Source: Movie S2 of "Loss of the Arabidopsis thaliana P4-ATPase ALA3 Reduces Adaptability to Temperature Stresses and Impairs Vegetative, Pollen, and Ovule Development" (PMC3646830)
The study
P4-ATPases are thought to flip specific lipids between the two leaflets of a membrane. ALA3 is one such protein and was earlier reported at the trans-Golgi network. The authors study plants carrying T-DNA disruptions of ALA3 under different growth conditions and examine their vegetative growth, pollen and ovules.

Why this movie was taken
It is part of a first look at the cell biology of growing mutant pollen tubes; Movie S1 is the wild-type counterpart. A single panel, labelled ala3, shows a pollen tube grown in vitro on agarose germination medium; the allele is not stated for this movie. Imaging is DIC (transmitted light, 60x objective), with no fluorescent marker, so grey levels show optical relief and not a specific molecule. The paper says organelles and large vesicular bodies can be followed this way. Images are about 0.6 s apart over about 1 min; playback is about 10x real speed. Scale bar 5 µm.

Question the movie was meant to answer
How do organelles and vesicles move inside a growing pollen tube that lacks ALA3?

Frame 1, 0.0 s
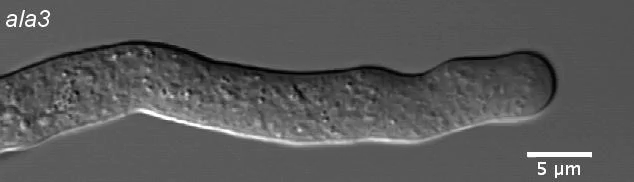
A pollen tube is a single cell that grows only at its tip, where secretory vesicles fuse to add membrane and wall material. In angiosperm tubes generally, myosin carries organelles along actin cables, forward near the cell edge and back through the core. This "reverse fountain" turns around below the apex, so large organelles are kept out of a vesicle-filled clear zone. ALA3 probably flips lipids at the trans-Golgi network, where secretory vesicles form. Lipid asymmetry is thought to help membranes bend and recruit trafficking proteins, so losing ALA3 could alter vesicle supply, organelle transport or the organisation of the tip. This movie tests whether organelle movement looks disturbed.

At the start, the mutant tube is intact and still polarised. Its shank is packed with granular organelles, coarsest in the older part away from the tip, where a cluster of small bodies lies among larger ones; DIC cannot identify them. The last several micrometres, up to the rounded dome, are smoother, as expected of a clear zone whose vesicles are too small to resolve. The tube's wavy outline records earlier changes in growth direction, but without the wild type it cannot be blamed on ALA3 loss. One frame cannot show streaming or growth.

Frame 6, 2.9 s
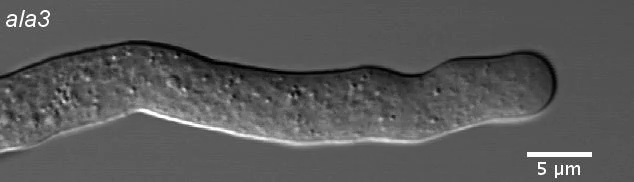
Organelles in the mutant shank are moving, so loss of ALA3 has not stopped transport in this tube, and the mid-shank already carries traffic both ways. Toward the flank on the outer side of the bend small bodies run tipward, while toward the inner side others return to the grain, at roughly 0.5-0.7 µm/s each. Just past the bend, one small core body also travels about 1 µm back in under 3 s, roughly 0.4 µm/s. Opposed lanes like these fit a reverse fountain seen in one optical slice and are probably driven by myosin on actin.

Neighbouring bodies still behave differently. One a couple of micrometres ahead of the core body barely moves, and a rounder one, about 1 µm across, comes into focus between them; it may be a vacuole or large vesicle moving in depth. The cluster in the older shank also stays put as a group, perhaps because its members are tethered or between runs, though pausing is common in wild-type tubes too. The apical dome stays smooth and gains less than 0.01 µm, where the wild-type tube of Movie S1, averaging about 2 µm/min, would gain about 0.1 µm. Growth here is therefore slow.

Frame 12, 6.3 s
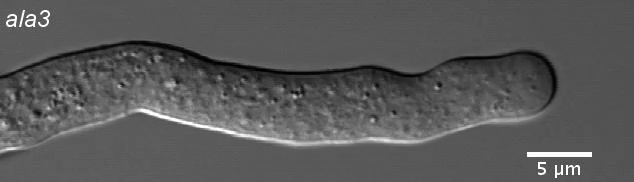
The older shank's cluster is held in place but is internally active: over about 3 s its small bodies shuffle and spread from roughly 1 µm to 2 µm across, while the group as a whole hardly travels. They are probably loosely confined, perhaps around a larger organelle or in tangled actin, and moved by short myosin-driven pulls or neighbouring flow; some may also be moving in depth. The earlier idea of tethering therefore needs to allow movement within the group.

Nearer the tip, a small body along one flank drifts rearward by about 1 µm in under 2 s, whereas another at the narrowing behind the apical swelling stays nearly still. Transport thus remains uneven.

Small granules also become visible within about 2 µm of the dome's edge, so this apex is not strictly organelle-free. They may have been carried forward or come into focus; without wild type, weakened exclusion cannot be inferred. The tip shows no measurable advance.

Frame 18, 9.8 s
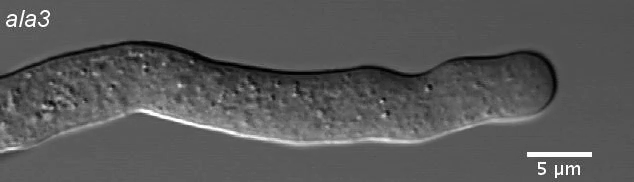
Organelles in this mutant tube are being carried both ways at once, and the two directions mostly keep to opposite sides of the shank. Toward the outer flank of the bend and mid-shank, several small bodies move 1-2 µm tipward, while in the inner half others return about 1 µm toward the grain. At the bend, nearer the midline, a compact body creeps about 0.6 µm rearward while the larger rounded one ahead of it shifts a similar distance tipward, shrinking as it probably leaves focus. Oppositely oriented actin cables lying side by side, and mingling where the lanes meet, would explain this.

The body at the narrowing, nearly still before, now drifts back about 0.7 µm, mostly in the last second. This favours a pause over permanent anchoring. In the mid-shank, a clump briefly draws out into a curved chain and then loosens without travelling, perhaps tugged by motors or flow.

One granule near the dome stays distinct and advances about 0.5 µm, to within about 1 µm of the dome's edge by about 9 s, before starting to back away. Its approach is real movement, and it brings an organelle deep into the zone normally kept for vesicles. The tip gains only about 0.01 µm.

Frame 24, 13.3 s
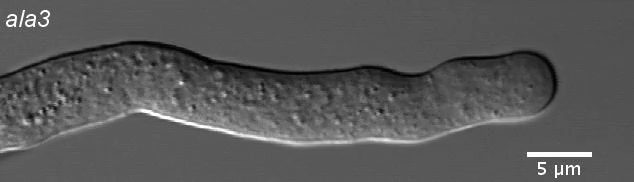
The two lanes are now clearest in the mutant tube's mid-shank and look like a local reverse fountain. Close to the outer flank, two small bodies run tipward in succession at roughly 0.6-0.9 µm/s, while a larger irregular body deeper in the cytoplasm drifts about 1.4 µm back toward the grain in just over 2 s. Myosins on oppositely oriented actin cables could produce these lanes.

Just inward of the forward lane, one body hardly moves. Another advances about 0.4 µm, then stops beside it, and a third later catches up with the stopped one. Attachment to cables, or release from them, probably differs between neighbouring organelles, so passive flow alone is unlikely to explain the movement.

The older shank's cluster keeps rearranging in place. The granule that had approached the dome now moves back about 0.5 µm and ends almost 2 µm from the dome's edge. It has thus entered the apex, turned and begun to leave, so small bodies can reach this zone but need not stay. The tip gains only about 0.02 µm.

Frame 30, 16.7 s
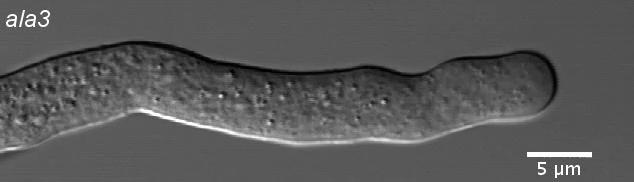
Near the bend, the mutant tube runs sustained transport in opposite directions. One small body travels rearward without stopping, covering almost 3 µm in 3.4 s (about 0.8 µm/s), the longest run followed so far. Another moves about 1.6 µm tipward, close against the opposite flank. Myosins walking on oppositely oriented actin cables would explain both, so this tube can support fast, persistent movement without ALA3.

The rearward run lies only about 1 µm inside its flank, so the edge-forward, core-rearward pattern I described is not symmetrical in this optical slice. Between the two paths, a third body stays within about 0.2 µm, which argues that organelles differ in cable attachment or tethering.

In the older shank, the long-lived cluster loosens into scattered bodies; its members may have separated or left focus. Granules in the apical swelling come and go and are faint by the end. The tip still shows no measurable advance.

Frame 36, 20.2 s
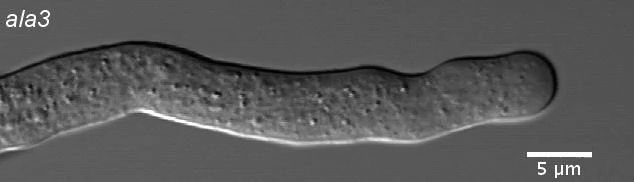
Transport in the mutant shank now shows a clear run and stop. A small body just behind the narrowing moves about 1.5 µm tipward and outward in roughly 2 s (about 0.8 µm/s), then slows sharply near the flank and barely moves for the remaining 1.5 s or so. Myosin probably carried it along a cortical actin cable until it detached, was tethered, or reached sparser actin near the apex. One stop cannot show that a barrier excludes organelles from the tip.

In the older shank, a rounded body over 1 µm across stays put beside an oblique row of small bodies, which jostle but keep their line for about 2 µm. My last note made that region sound more dispersed than it is: some bodies remain organised, perhaps along a shared cable or strand of endomembrane.

Small granules are distinct again in the apical swelling, one about 2.5 µm behind the dome's edge, while the outermost cytoplasm stays smoother. Tip advance remains unmeasurable.

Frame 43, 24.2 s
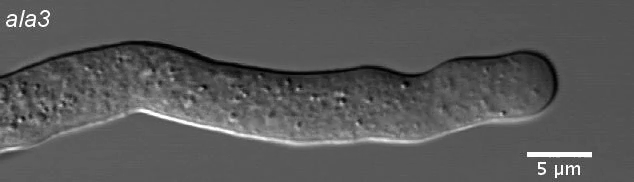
The core cytoplasm at the bend now carries several organelles rearward together, which is the clearest sign so far of a shared return stream. Two small bodies sit almost still for about 1.5 s, close up until they can no longer be told apart, then move about 1.4 µm toward the grain in just over 2 s. A smaller body ahead of them on this return path does much the same, pausing and then running at roughly 0.9 µm/s, while two larger ones trail at about 0.2-0.4 µm/s. Myosin on rearward-leading actin cables probably starts the faster runs, and entrained cytoplasm may drag the slower bodies. A shared direction with unequal speeds suggests both contribute.

The body that stopped at the flank behind the narrowing stays within about 0.5 µm throughout, so its halt is lasting; tethering or sparse local actin remains plausible. One granule in the apical swelling also stays put beside its flank. The tip does not measurably advance.

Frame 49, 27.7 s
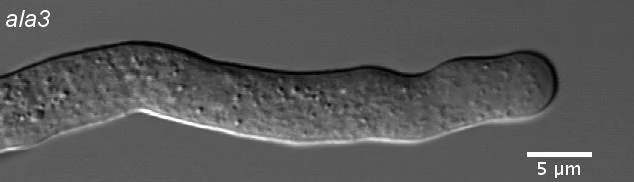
The return stream at the bend continues in this mutant tube and now clearly reaches well outside the core. A compact body about 1 µm from the flank on the inner side of the bend runs almost 2 µm rearward in 2.3 s, about 0.8 µm/s. This weakens my "core" description: rearward traffic here is broad and off-centre, and this optical slice may cut the actin cables asymmetrically.

Deeper in, another body covers a similar distance at about 0.55 µm/s, while the larger rounded one beside it lags at roughly 0.35 µm/s and fades, probably leaving focus. Closer to the outer flank, a body holds within about 0.3 µm while a neighbour appears to pass it at about 1 µm/s, then slows. That contrast favours individual attachment or tethering over bulk flow alone.

The body halted behind the narrowing grows fainter, probably moving slightly in depth, but remains within about 0.3 µm of its place, so its hold continues. Small granules persist in the apical swelling, some within about 1.5 µm of the dome's edge, and the tip shows no advance visible by eye.

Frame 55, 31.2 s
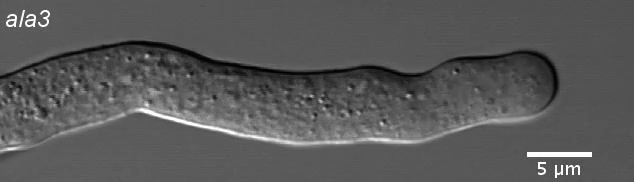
The mutant tube sustains fast organelle transport beside much slower traffic. Within 1 µm of the inner flank at the bend, a compact body, probably the one followed in my last note, runs about 4 µm rearward in 3.5 s without an obvious stop. At roughly 1.1 µm/s, this is the longest run so far. Such persistence fits myosin staying on a continuous actin cable, with another body following at about 0.6 µm/s. On the opposite side, two bodies creep tipward at only 0.3 µm/s.

Farther forward, on the same side as the fast return run, another small body moves about 1.3 µm tipward. Lane direction therefore depends on position along the tube as well as distance from the edge, perhaps because cables cross or turn.

A body at the narrowing is distinct again and barely moves until a slight final tipward shift; if it is the one halted earlier, tethering remains likely. Another stays fixed in the apical swelling, about 8 µm behind the dome. The tip shows no measurable advance over this interval.

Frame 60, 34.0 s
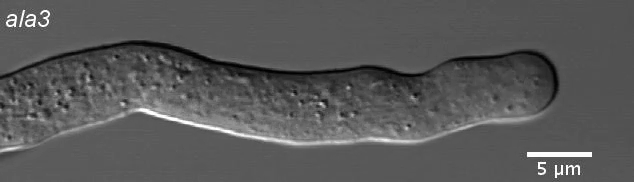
Two oppositely directed transport lanes persist across the bend of this mutant tube, and the tipward one now carries a convoy. About 1 µm inside the outer flank, three small bodies in file all move toward the tip, the front two by 1.1-1.3 µm and the last by about 0.7 µm, slowing almost to a stop. Probably they share a bundle of actin cables, but the widening gap behind the middle one suggests separate motor activity or attachment rather than uniform flow.

At the inner flank, the fast return runner continues rearward for about 1.8 µm but slows from roughly 0.9 to 0.4 µm/s before picking up again, so its persistence does not mean constant speed.

Farther forward on that side, the small tipward body appears to continue almost 2 µm to the narrowing, while a body across from it there barely moves, as tethering would predict. The one held in the apical swelling fades from view, so its fate is unknown. A granule sits about 1.5 µm from the dome's edge, and the tip does not measurably advance.

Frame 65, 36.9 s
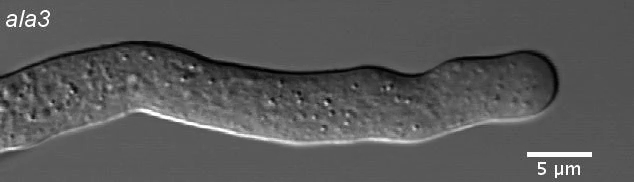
Behind the narrowing, the body that had been held for many seconds is released and turns back. It swings inward from the outer side and, from about 35.5 s, moves roughly 0.6 µm rearward. Its hold was therefore reversible, and it goes from an outer tipward run toward the inner return path, the turn expected of a reverse fountain. Opposite it, near the inner flank, a small body creeps about 0.6 µm tipward, nearly stops, and has not turned back.

The fast return runner has rounded the bend and continues almost 2 µm into the older shank at about 0.7 µm/s. There, moving and held organelles share crowded cytoplasm: a rounded body about 0.7 µm across stays within about 0.1 µm, while a small body beside it creeps about 1 µm tipward. Bulk flow would probably shift both, so motors acting on individual organelles, with tethering of some, fit better.

In the mid-shank, a tight clump holds for about 2 s and then loosens into scattered bodies, some perhaps changing depth. The tipward lane at the outer flank of the bend seems slower. Small granules remain in the apical swelling, one about 2 µm behind the front of the dome, and the tip gains only about 0.02 µm.

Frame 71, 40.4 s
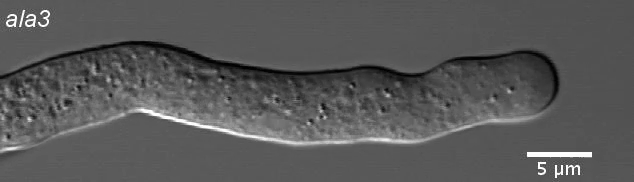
Organelles now reverse direction behind the narrowing of this mutant tube, about 10 µm or more from the dome. The body released there, probably the one seen next, continues inward and rearward by about 2 µm in 3.4 s, at close to 1 µm/s mid-way. Near the inner flank, the small body that had crept tipward stops and then returns about 1 µm before fading. Both now head toward the grain, so this region acts as a turning zone as well as a holding place, probably where cortical and inner actin cables join. Two newly distinct bodies near the outer flank stay within about 0.4 µm, so holding recurs.

In the older shank, the return runner covers another 1.7 µm or so at about 0.7 µm/s before it is lost. Around it movement is slower: a compact clump resolves into two small bodies that both creep tipward, the leading one about 0.8 µm and its partner half as far, while a dark body closer to the bend holds nearly still after 38.7 s. Intermittent pulls on separate organelles would give such unequal steps.

In the apical swelling, one granule stays put about 5 µm behind the dome's front, while another shifts about 0.6 µm, mostly crosswise. The tip gains about 0.02 µm.

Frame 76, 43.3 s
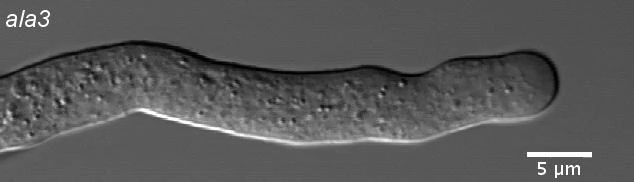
Two small bodies leave a mid-shank clump in file and join the rearward lane on the inner side of this mutant tube, each covering about 2 µm in 2.9 s (roughly 0.7-0.8 µm/s). The rest of the clump rearranges from a crosswise stack into a lengthwise row and stays behind. Engagement with a cable therefore seems to be decided organelle by organelle, as expected if motors or attachments act individually. The body turning back from the narrowing also continues about 1.8 µm rearward.

The older shank carries fast traffic the other way. About 1 µm inside the flank that forms the inner side of the bend, a small body runs about 1.8 µm toward the tip, accelerating from roughly 0.4 to 0.8 µm/s. The dark body deeper in the same stretch stays within about 0.3 µm, and small bodies between them creep well under 1 µm. Closer to the bend, earlier runners on this flank went rearward, so lane direction varies along the tube.

In the apical swelling, the granule that had stayed put about 5 µm behind the dome's front now shifts about 0.6 µm, mostly crosswise, while its neighbour holds. Pausing there is therefore reversible. The tip gains about 0.02 µm.

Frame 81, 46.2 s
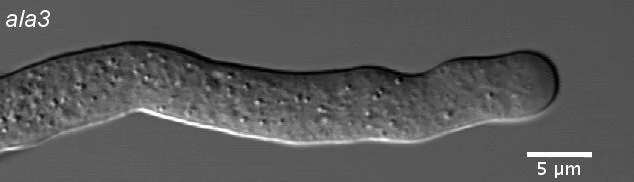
The rearward lane on the inner side of this mutant tube's mid-shank now runs fast and in file. One small body covers about 3 µm in 2.9 s (roughly 1 µm/s), a companion about 2.3 µm, and a third, nearer the bend, about 2.6 µm. Sharing a path at 0.8-1.0 µm/s fits myosins on one bundle of actin cables, and this is the stream that reaches the inner flank just past the bend.

Behind the bend, the small body near the inner flank of the older shank keeps going tipward for about 1.6 µm (0.55 µm/s) without a clear stop; it is the same runner as before, so the run persists over about 6 s. Only about 1 µm deeper, another body stays within about 0.3 µm, and farther in, two small ones drift 0.3-0.6 µm rearward. Separate, oppositely directed cables with some organelles tethered would probably produce this mixture better than a single bulk stream. Tipward and rearward traffic thus approach the bend from both sides, perhaps where cables cross or turn inward.

The newly arrived pair behind the narrowing stays within about 0.4 µm, consistent with temporary holding. In the apical swelling, the forward granule fades while the rear one remains. The tip gains about 0.01 µm.

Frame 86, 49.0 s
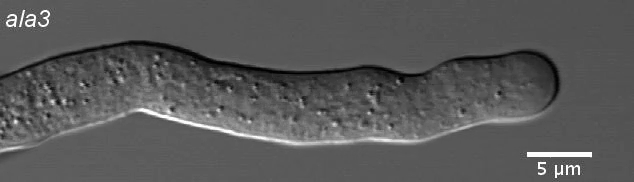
In the mid-shank of this mutant tube, the fast rearward file on the inner side continues, its leading small body covering about 2.6 µm in 2.9 s (0.9 µm/s) and others about 1.6 µm, while outer-flank bodies move 0.7-1.3 µm tipward.

The older shank mixes held organelles with slow movement in both directions. A pair of bodies in mid-cytoplasm stays within about 0.1 µm, while two small bodies on its tipward side drift 0.6-0.7 µm rearward, one coming almost against it. About 1 µm toward the outer flank, a clump edges 0.3 µm tipward; closer to the inner flank, another body creeps about 0.5 µm tipward. Such divergence fits tethering plus brief myosin-driven pulls better than one stream. The contrast with the mid-shank suggests that organised cables serve that stretch better than the crowded older part. Beside the held pair, small bodies rearrange into an oblique row, perhaps along a shared cable or membrane strand.

Behind the narrowing, the body nearest the flank stays fixed, but its partner shifts about 0.5 µm rearward. In the apical swelling, a granule moves about 0.6 µm tipward, then stops about 4.5 µm behind the dome's front. The tip gains about 0.02 µm.

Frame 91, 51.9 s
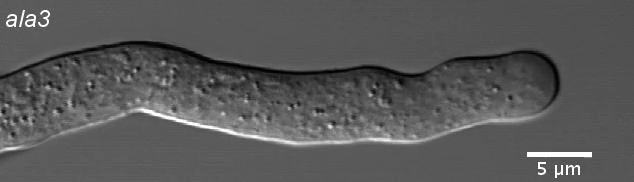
Slow tipward creep now prevails in the inner half of this mutant tube's older shank, while organelles across from it are mostly held. Toward the inner flank, one body moves about 0.8 µm toward the tip and slightly inward over 2.9 s. Another, farther back, covers about 0.7 µm, mostly by 50.8 s, before slowing. A small body between them shifts only about 0.2 µm, so brief pulls by myosin on individual organelles still fit better than a uniform stream. Near the outer flank, one body stays within about 0.2 µm, as tethering would predict.

The oblique row I noted breaks up by about 50.2 s, which weakens the idea of a shared cable or membrane strand and favours chance crowding.

Behind the narrowing, the flank body stays fixed. In the apical swelling, the granule holds about 4.5 µm behind the dome's front until late, when two granules are visible, the forward one less than 4 µm from it; it may have arrived or come into focus. Tip advance remains unmeasurable.

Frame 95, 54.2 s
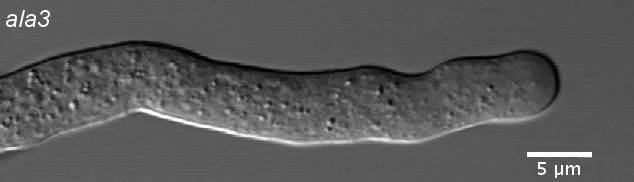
The inner half of this mutant tube's older shank has lost its slow tipward creep, so that bias was brief. One body there hardly moves until 53.1 s, then slips about 0.6 µm back toward the grain. Its neighbour 1 µm away holds within about 0.3 µm, while near the outer flank another body creeps about 0.7 µm tipward. Intermittent myosin pulls on individually attached or tethered organelles still explain this mixture better than bulk flow. Farther back, a row of small bodies keeps its spacing until 53.1 s, then breaks up, again favouring chance crowding.

Behind the narrowing, one body shifts about 0.6 µm tipward as the body nearest the flank fades, leaving its fate unknown. In the apical swelling, the forward granule advances about 0.7 µm, pauses roughly 3 µm behind the dome's front, then fades. Real transport therefore brings some granules this far, besides any focus changes. Tip advance remains unmeasurable.

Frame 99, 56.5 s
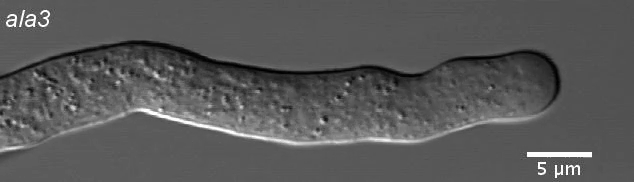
One organelle in this mutant tube's older shank makes a fast run that ends against a held neighbour. A small body travels about 1.6 µm rearward and inward in under 2 s (roughly 0.9 µm/s), reaching a rounded body that stays within about 0.2 µm throughout. Myosin probably pulled the runner along an oblique actin cable. The rounded body may be tethered at a cable crossing that halts arrivals, though brief membrane contact or chance overlap in depth is equally possible. The run again shows that quiet spells here do not mean lost motor activity.

Toward the outer flank, a line of small bodies draws out tipward, its front advancing about 0.7 µm while its rear moves only about 0.2 µm. Such stretching fits uneven pulling or attachment along one strand better than uniform flow.

In the apical swelling, a granule holds about 5 µm behind the dome's front, so pausing there recurs. Tip advance remains unmeasurable.

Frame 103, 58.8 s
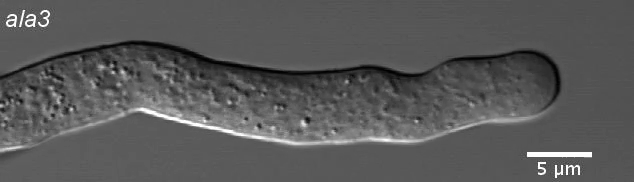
Motors keep working on separate organelles up to the end of the record in this mutant tube. In the older shank, the line of small bodies that had stretched near the outer flank now moves tipward as a unit, about 0.5 µm in 2.3 s, at nearly constant length. This favours a shared strand, or linkage between the bodies, over uneven pulling. Near the inner flank, two bodies creep tipward by about 0.6 µm, one fading late. Between these lanes the rounded body stays within about 0.4 µm while small bodies collect beside it, consistent with tethering at a crowded site.

In the mid-shank, one body appears to move rearward about 1.4 µm. In the apical swelling, a granule shifts roughly 0.7 µm tipward, about 7 µm behind the dome's front.

Bidirectional transport therefore persists without ALA3, but subtler defects need comparison with wild type. The tip again shows no measurable advance, although small gains across intervals could add up unnoticed.

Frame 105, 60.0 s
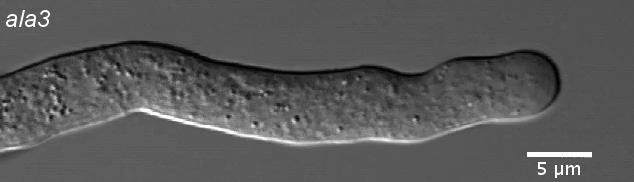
In the mid-shank of this mutant tube, a rearward stream near the flank that forms the inner side of the bend is still running when the record ends. Within about 1.5 µm of that flank, two small bodies travel 1.2-1.4 µm toward the grain in 1.2 s (about 1 µm/s), the one farther from the bend speeding up midway. A larger rounded body farther forward follows at roughly 0.6 µm/s, while one beside the fast pair shifts only about 0.3 µm. Myosins on a shared actin cable, with unequal attachment or drag, would probably give these speeds.

In the older shank, the line near the outer flank stops advancing but keeps its shape, still consistent with linked bodies, and the crowd beside the inner lane stays within about 0.2 µm. A body farther back creeps about 0.4 µm tipward.

The body behind the narrowing is nearly fixed, small granules remain in the apical swelling, and tip advance is again unmeasurable. Transport is thus still patchy but active, with no sign of stalling without ALA3.

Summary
A pollen tube adds membrane and wall at its tip while myosin, in angiosperm tubes generally, moves organelles along actin cables. This *ala3* tube stays intact and polarised, with a granular shank and a smoother apex. Organelles move both ways throughout, and in the bend and mid-shank the directions mostly keep to opposite sides: tipward toward the flank on the outer side of the bend, rearward in the inner half. Individual bodies follow the rearward lane for 7-10 µm, at up to about 1.1 µm/s. The older shank is less orderly. Behind the narrowing many bodies pause, but holding is reversible: one arrives at about 20 s, stays some 14 s, then turns inward and returns rearward (36.9-40.4 s). Small granules repeatedly enter or come into focus in the apical swelling; one advances to within about 1 µm of the dome's edge at about 9 s and backs away again. The dome advances about 0.29 µm in 60 s against an unmoved shank, steadily, and slightly faster toward the end (0.24 rising to 0.37 µm/min).

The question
Partly answered. In this tube, organelles move individually in both directions, with runs of about 0.4-1.1 µm/s, pauses and long holds (best seen to 13.3, 31.2, 40.4, 46.2 and 60.0 s). ALA3 is therefore not required for active long-range transport, and motors, probably on actin, still work. Three differences appear beside the wild-type tube of Movie S1. That tube grew about 2.2 µm in the minute, roughly eight times more. Its well-contrasted organelles, tracked the same way, had a median axial speed of about 0.32 µm/s against 0.19 here. Its last 3 µm or so stayed almost free of distinct granules (at most 2 of 104 frames), whereas granules lay within 3 µm of this dome in 24-61 of 105 frames, depending on the detection threshold. One tube of each genotype, in somewhat different optics, cannot establish an ALA3 effect, but a later paper cites disorganised cytoplasmic streaming in *ala3* tubes (PMC4404812). In this tube the disorder looks like slower movement, holding and looser tip exclusion rather than loss of lanes. DIC cannot resolve single secretory vesicles or identify organelles, so vesicle supply, lipid asymmetry and fusion remain untested.

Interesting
1. Fast transport accompanies very slow growth, about 0.3 µm/min. Growth may be limited by vesicle formation or fusion rather than by organelle delivery. The slow advance is certain, but its cause is not: this tube may be pausing or ageing. Longer recordings of both genotypes, with a labelled secretory vesicle marker and FM4-64, would test this.

2. Some bodies stay fixed while neighbours run past, one run ends against a held body (56.5 s), and one long-held body is later released into return flow. This could reflect tethering, contact sites or cable crossings. The holding and release are well supported, the mechanism a guess. Lifeact with organelle markers, and mild latrunculin treatment, would help.

3. Granules enter an apex that the wild-type tube keeps clear. Apical actin is thought to act as a barrier to large organelles (PMC7744591), so it may be loosened here, either by ALA3 loss or simply by slow growth. Entry is well supported; weakened exclusion in *ala3* generally is speculative. Three-dimensional imaging of actin and organelles in growth-matched wild-type and *ala3* tubes would separate these.

